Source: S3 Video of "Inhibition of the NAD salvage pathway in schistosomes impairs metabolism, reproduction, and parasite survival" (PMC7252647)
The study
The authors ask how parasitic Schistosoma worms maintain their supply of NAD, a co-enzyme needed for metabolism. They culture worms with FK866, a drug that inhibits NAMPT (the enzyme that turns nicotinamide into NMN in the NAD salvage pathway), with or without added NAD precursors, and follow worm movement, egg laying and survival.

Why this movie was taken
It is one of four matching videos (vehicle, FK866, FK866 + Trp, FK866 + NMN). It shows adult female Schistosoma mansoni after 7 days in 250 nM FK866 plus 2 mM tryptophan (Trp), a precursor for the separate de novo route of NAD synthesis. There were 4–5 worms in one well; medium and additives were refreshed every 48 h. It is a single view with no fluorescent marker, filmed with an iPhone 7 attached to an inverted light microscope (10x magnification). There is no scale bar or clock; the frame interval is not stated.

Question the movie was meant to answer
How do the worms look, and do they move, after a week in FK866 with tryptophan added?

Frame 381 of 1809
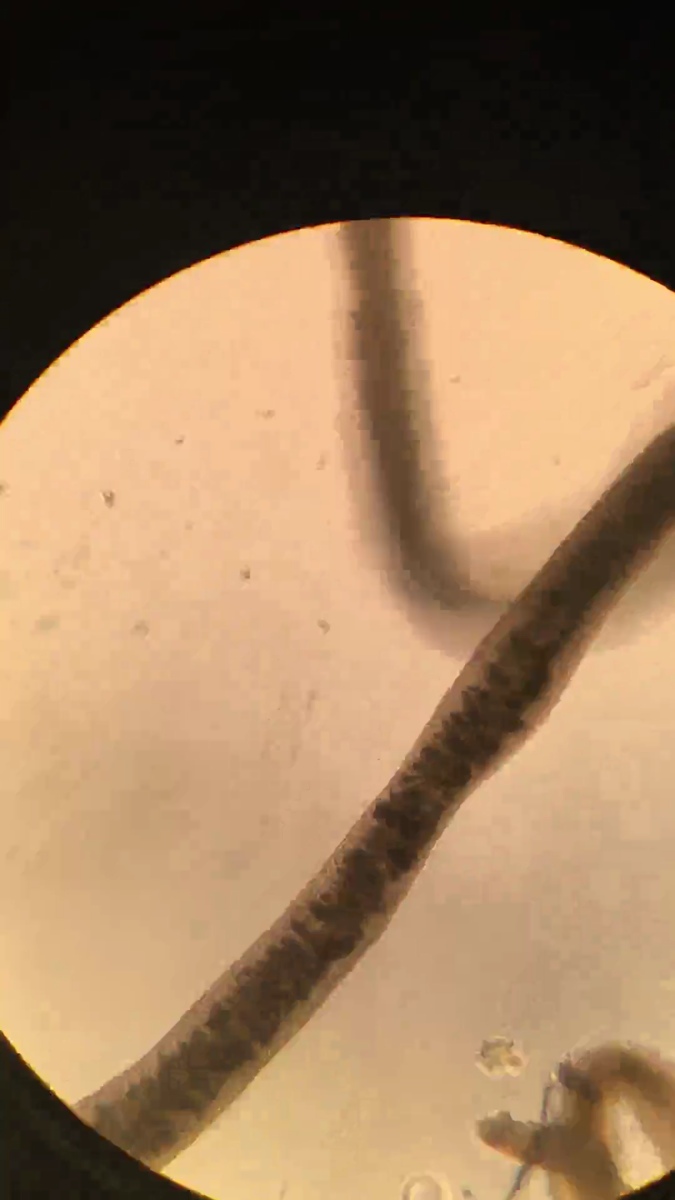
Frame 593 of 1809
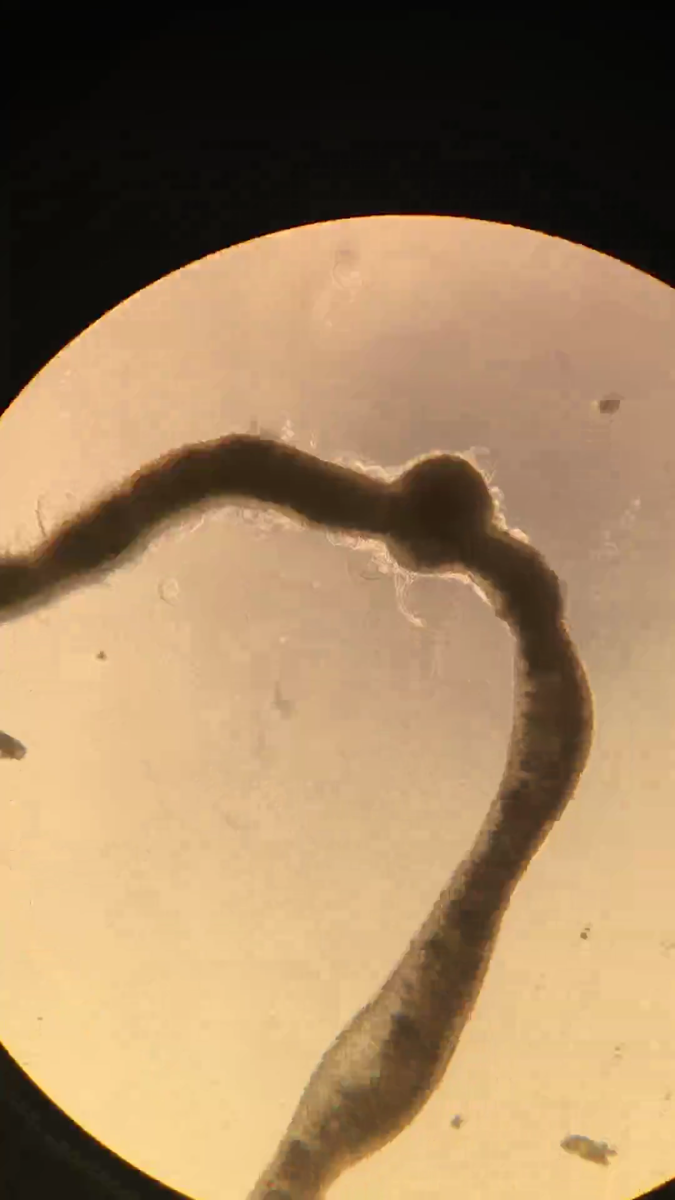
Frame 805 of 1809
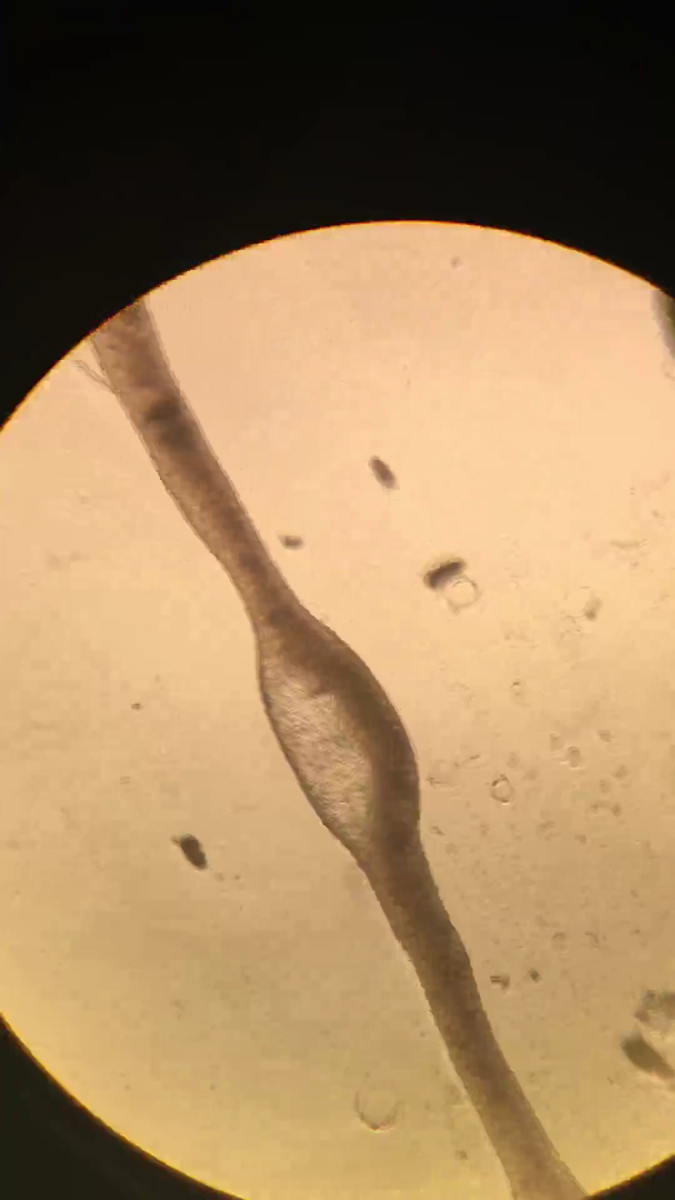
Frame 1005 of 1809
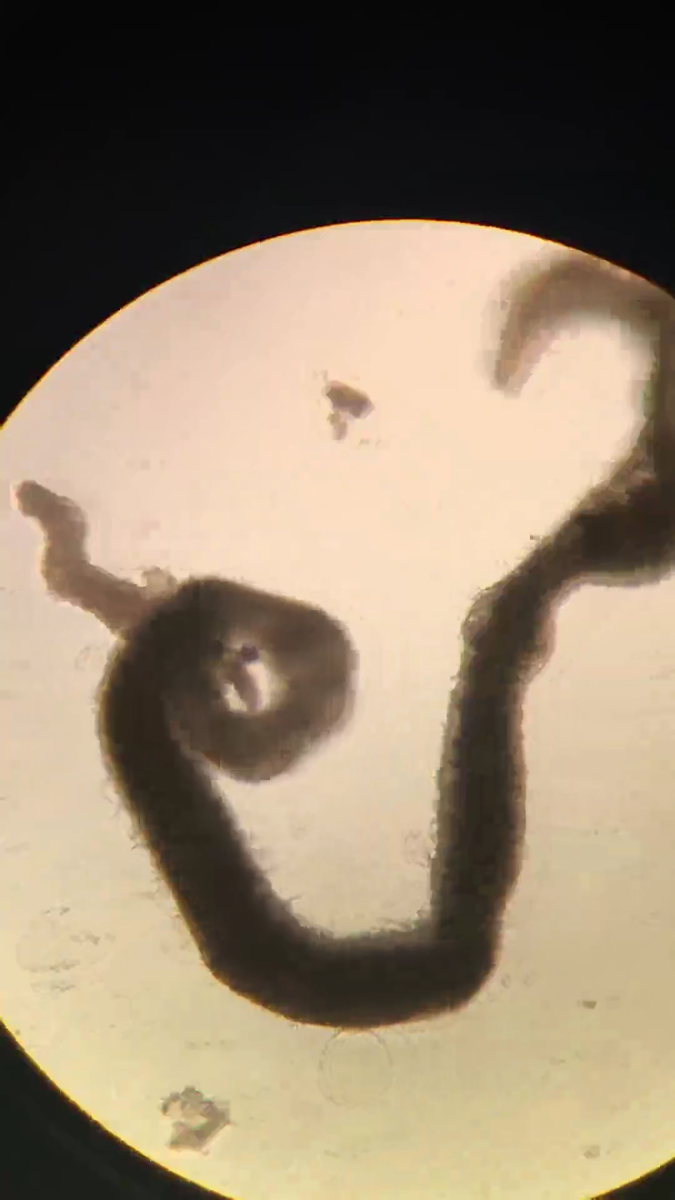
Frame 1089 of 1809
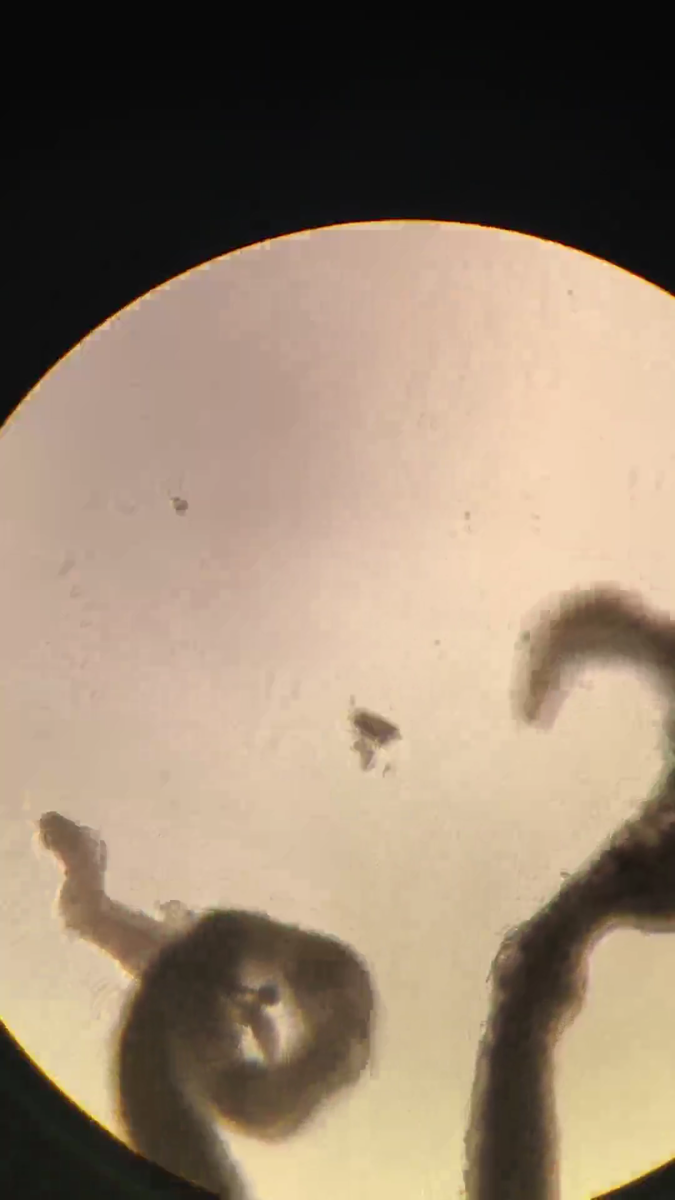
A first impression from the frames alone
One body divides into a blebbing region and a ballooning region. Seen: following this worm, clear vesicles and strands crowd the dark, opaque stretch and knob (frames 485-593). They become sparse in the paler stretch, which instead swells into pockets with a clean edge (frames 679-921). Inference: the two kinds of damage seem to exclude each other along a single animal. If the outer membrane sheds blebs in one region, fluid and excess membrane may be lost outward there, while where the surface stays sealed fluid may collect inside. Vitelline content could set the difference, but the looped worm has a smooth, vitelline-looking trunk, so opacity alone does not predict blebbing.

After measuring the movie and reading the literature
Bubbles and pockets separate in one worm
In one female worm kept a week in FK866 plus tryptophan, clear bubbles cover one stretch of the body and two clean-edged swellings lie in another, but one worm, with a separation that chance alone would often give, cannot show that the two kinds of damage exclude each other.

The first reader saw a female worm that sheds clear vesicles along one stretch and swells into pale pockets along another, and suggested that the two kinds of damage exclude each other.

The claim needs several worms, or one sharply focused pocket with blebs to refute it. Neither is available: the pattern is seen in one worm, in one of four movies, at one time point.

What is seen is real. Stitching frames 437-921 gives one unbroken animal. Texture outside the body is about five times background along the dark stretch and knob (0.021), then drops to 0.005-0.008 within about one body width. Edge sharpness is equal across the border, so focus is not the cause. The step holds on both flanks and at three band widths, and two of two scoreable pockets are bleb-free on both sides, as the first reader said. The third pocket is blurred and touched by debris; one flank scores 0.018, so it could not be used either way.

The exclusion is nevertheless not supported. With one bleb block and two or three pockets, no overlap is expected by chance 36-51% of the time. Most of the clean stretch, including dark body just beyond the knob, has neither sign. One other worm in the well has vesicles on a widened pale flank (0.019 and 0.037, against 0.009 opposite) and on a paler end (0.030-0.035). I first took these for two worms; a second stitched strip shows one. The flank may not be a pocket of the same kind, so this weakens exclusion without disproving it. Opacity alone does not predict blebs: a striped dark trunk is quiet at 0.006-0.008. Fluid escape, timing and cause are untested.

Vehicle and NMN worms look smooth by eye in the frames sampled, but an automated count did not separate controls from treated wells, because eggs and debris mimic blebs. A mild bulge in vehicle suggests that one pocket could be an enlarged normal organ.

The likeliest account is patchy degeneration after NAD depletion, with shedding and swelling as separate signs. The paper already shows tegument loss and vacuolization, mainly in males, and its SEM shows blebs beside intact surface; its dose-survival figure adds no morphology. Elsewhere imatinib causes swellings along the body and an oxamniquine derivative damages mainly the upper female body. What is left is a measured, sharp bleb border in one animal: a single case of a known kind of damage.

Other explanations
1. Mutual exclusion by pressure or membrane loss: about 8%. For: 2 of 2 focused pockets bleb-free on both flanks. Against: chance-level separation (36-51%), long stretch with neither sign, blebs on a widened pale flank in 1 other worm. Not strictly refuted.
2. Regional anatomy or a local tegument state sets where blebs form: about 25%, compatible with the best account. For: sharp border; regional blebbing in females is published. Against: blebs on dark trunks and on a paler end; a striped dark trunk is quiet at 0.006-0.008. Ends of the worm could not be assigned.
3. One pocket is an enlarged normal organ: about 15%. For: vehicle frame 125, NMN frames 481 and 1201 have single bulges. Against: three along one worm, relatively larger.
4. Focus, lighting or two overlapping worms: under 3%. Equal edge sharpness across the border, one strip.
5. Settled debris mimics the fringe: about 10%. For: loose rings in the medium. Against: the fringe hugs the body during panning (by eye).

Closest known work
Nearest: PMC7252647 (source; passages and figures opened). Same drug and day; surface blebs, tegument erosion and vacuolization shown, patchily. Differs: mainly male sections and SEM, no along-body map.
PMC4055459 (passages opened): imatinib gives 'bulges and swellings along the body' with gut-lining breakdown; no bleb comparison.
PMC6219169 (passages opened): oxamniquine derivatives cause blebs; female Fc-OXA damage mainly on the upper body; long-cultured controls also blebbed mildly.
PMC7846515 (passages opened): vacuolization and blebs reported together after praziquantel.
PMC5595316 (passages opened): MG-132 causes peeling, swelling and bubbles in the tegument.
Left as new: a measured, one-body-width bleb border in 1 female, with two bleb-free pockets beyond it. Searches on FK866 in worms and focal ballooning found no exclusion report.

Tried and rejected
Corrected on re-check: the pale blebbing end and the vesicle-fringed flank, first taken as two worms, are one worm (one weak join, 0.45 at frame 1261, with the body continuous by eye there and in frames 1260-1357 as supplied).
Automated halo count across movies failed: tiles above 0.014 were 31% vehicle, 40% FK866, 22% FK866+Trp, 21% NMN, because eggs and debris mimic blebs; so it does not separate treated from control and controls rest on my eye.
Per-bin width was corrupted and unused. One script crashed on the pale end and was redone with a simpler one; frame 241 of the loop worm had too little band (562 px) to count. Frames 1-33 are near-identical and count once.

